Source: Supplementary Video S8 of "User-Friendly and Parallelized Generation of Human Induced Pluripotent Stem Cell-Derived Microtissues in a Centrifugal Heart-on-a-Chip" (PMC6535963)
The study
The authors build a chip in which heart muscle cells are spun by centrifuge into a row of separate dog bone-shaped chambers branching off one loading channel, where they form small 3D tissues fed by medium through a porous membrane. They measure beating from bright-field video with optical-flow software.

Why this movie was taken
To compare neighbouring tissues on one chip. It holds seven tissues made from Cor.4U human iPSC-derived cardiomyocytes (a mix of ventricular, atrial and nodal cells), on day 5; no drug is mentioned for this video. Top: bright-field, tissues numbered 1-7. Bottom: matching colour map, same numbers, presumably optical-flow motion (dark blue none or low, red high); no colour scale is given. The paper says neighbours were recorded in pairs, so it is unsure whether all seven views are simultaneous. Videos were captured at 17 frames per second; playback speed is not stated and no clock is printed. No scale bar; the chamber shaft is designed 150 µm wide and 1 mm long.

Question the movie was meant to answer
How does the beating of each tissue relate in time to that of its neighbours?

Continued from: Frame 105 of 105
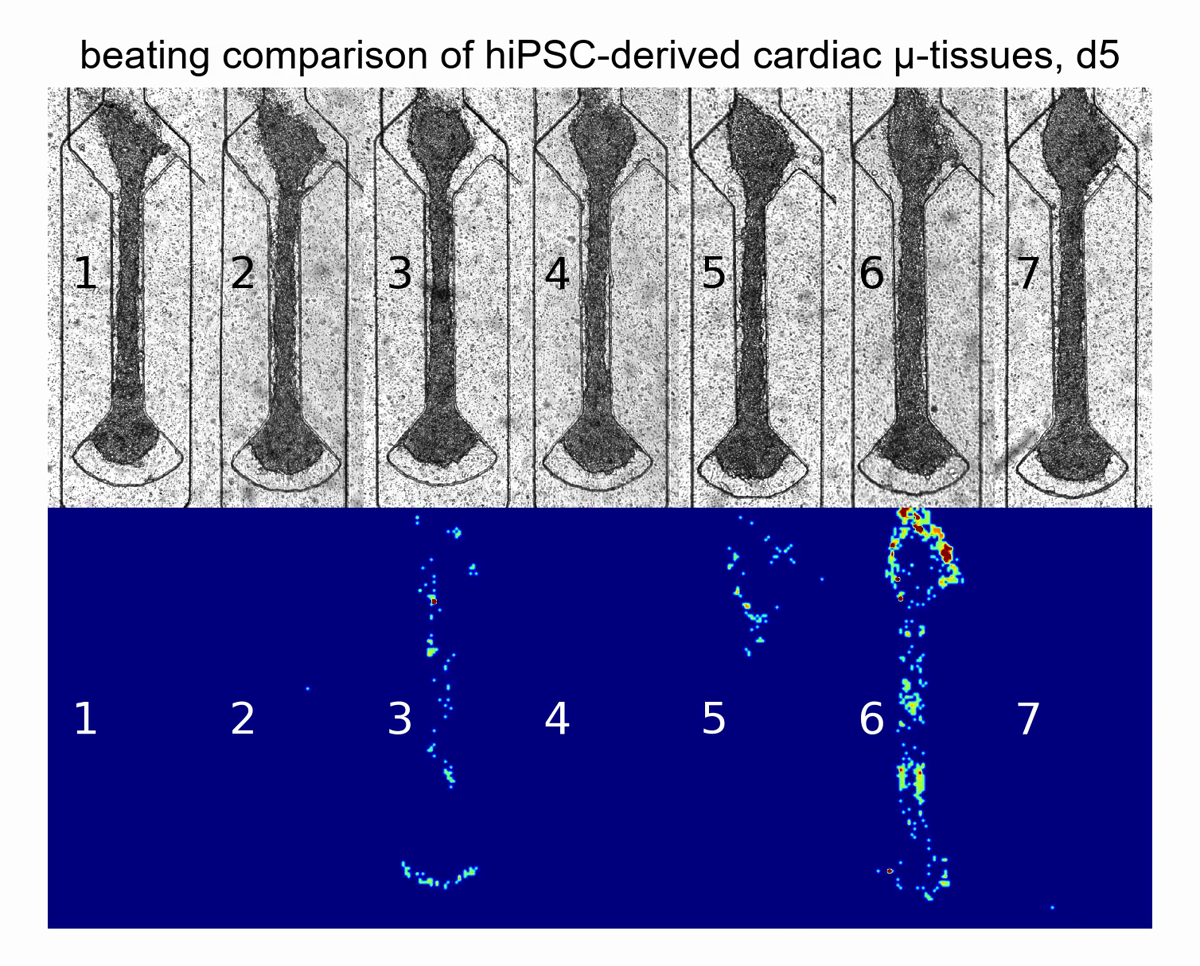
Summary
Each strip of human iPSC-derived heart muscle beats without pacing, as a separate contractile unit. In such muscle generally, nodal-like cells depolarise spontaneously, gap junctions spread the action potential, and calcium drives shortening before it is cleared. All seven strips repeat this behaviour over about 6 s, if each movie frame is one capture at 17 frames per second (time axes in the paper's isoproterenol-series videos imply about 18). Motion usually appears from knob to knob within one or two frames, dips, surges again and fades. The bright-field strips leave their resting form during the first surge and return during the second, so the two phases are shortening and relengthening.

Mean periods are 17.2 frames in tissue 1, 16.6 in 2, 20.6 in 7, 22.4 in 4, 22.2 in 5, 23.4 in 3 and 23.3 in 6, or about 1.0 to 1.4 s. Each strip keeps its own interval within about a frame. These unequal periods make the strips drift in and out of step: 3 and 7 start together at frame 3 and then separate, 7 overtakes 4 by frame 87, and 2 edges ahead of 1 at frame 96. Separate pacemaker cells reaching threshold at their own rates would explain this.

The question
Most neighbours do not share a fixed beat timing. Tissue 6's lag behind 7 grows from six to about seventeen frames (9, 32, 56, 80, 105), and 2 and 5 shift strongly (19, 44, 63). Tissues 1 and 2 stay close, but their lag closes from about three frames and reverses by at most one (14, 32, 63, 80, 96), as a period difference of about half a frame would produce. Tissue 5 leads 4 by a steady three or four frames (44, 65, 87), and 3 leads 6 by five or six, which fits similar rates or weak coupling.

The movie answers partly. Differences in period are clear, but phases between tissues mean little unless the views were simultaneous. The beats are not a looped clip: the first moving frame of each beat in 5 shows steadily less motion (17, 39, 61, 83, 105), so successive beats fall at different points between frames.

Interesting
A small loose clump of cells beside the channel-side knob of 5 beats about every 19 frames, against 22 for 5. Its start slides from about 14 frames after 5's onset to 10, 8 and 4 (31, 49, 68, 88). They share one chamber and view, so here independent rhythms are certain in time. Confidence is high for the drift and moderate that the clump contains pacing cardiomyocytes. Other heart cell aggregates have synchronised without touching, through a movable shared surface (PMC8313529), so proximity and fluid motion evidently did not suffice here. Calcium imaging, and watching the clump after it touches the tissue, would test the need for contact.

Tissue 5 repeatedly starts moving in its channel-side knob and neck (19, 39, 61, 83, 105). A stable pacemaking site may lie there, or that region may simply move most. Confidence in the pattern is moderate, and low for its cause. Fast voltage or calcium imaging, followed by staining for HCN4, would separate these.

Tissues 1 and 5 both complete their motion in about 0.4 to 0.5 s per beat, yet their periods differ by about 0.3 s, so the rate difference lies mainly in the pause. Pacemaker depolarisation probably differs, perhaps through nodal cell content. Confidence is moderate. Longer recordings with voltage dye, ivabradine to block HCN current, and cell-type counts would test it.

The channel-side knobs of 2 and 5 surge after the shaft or neck (38, 51, 71, 96). Uneven stiffness or tethering may delay recoil. In 2 the shaft is also nearer full motion than the knob when a beat is caught early (30, 63, 96), so later activation of the knob is possible too. Confidence in the pattern is moderate, and low for its cause. Directional displacement tracking with calcium imaging, before and after cutting the knob free, would distinguish these.

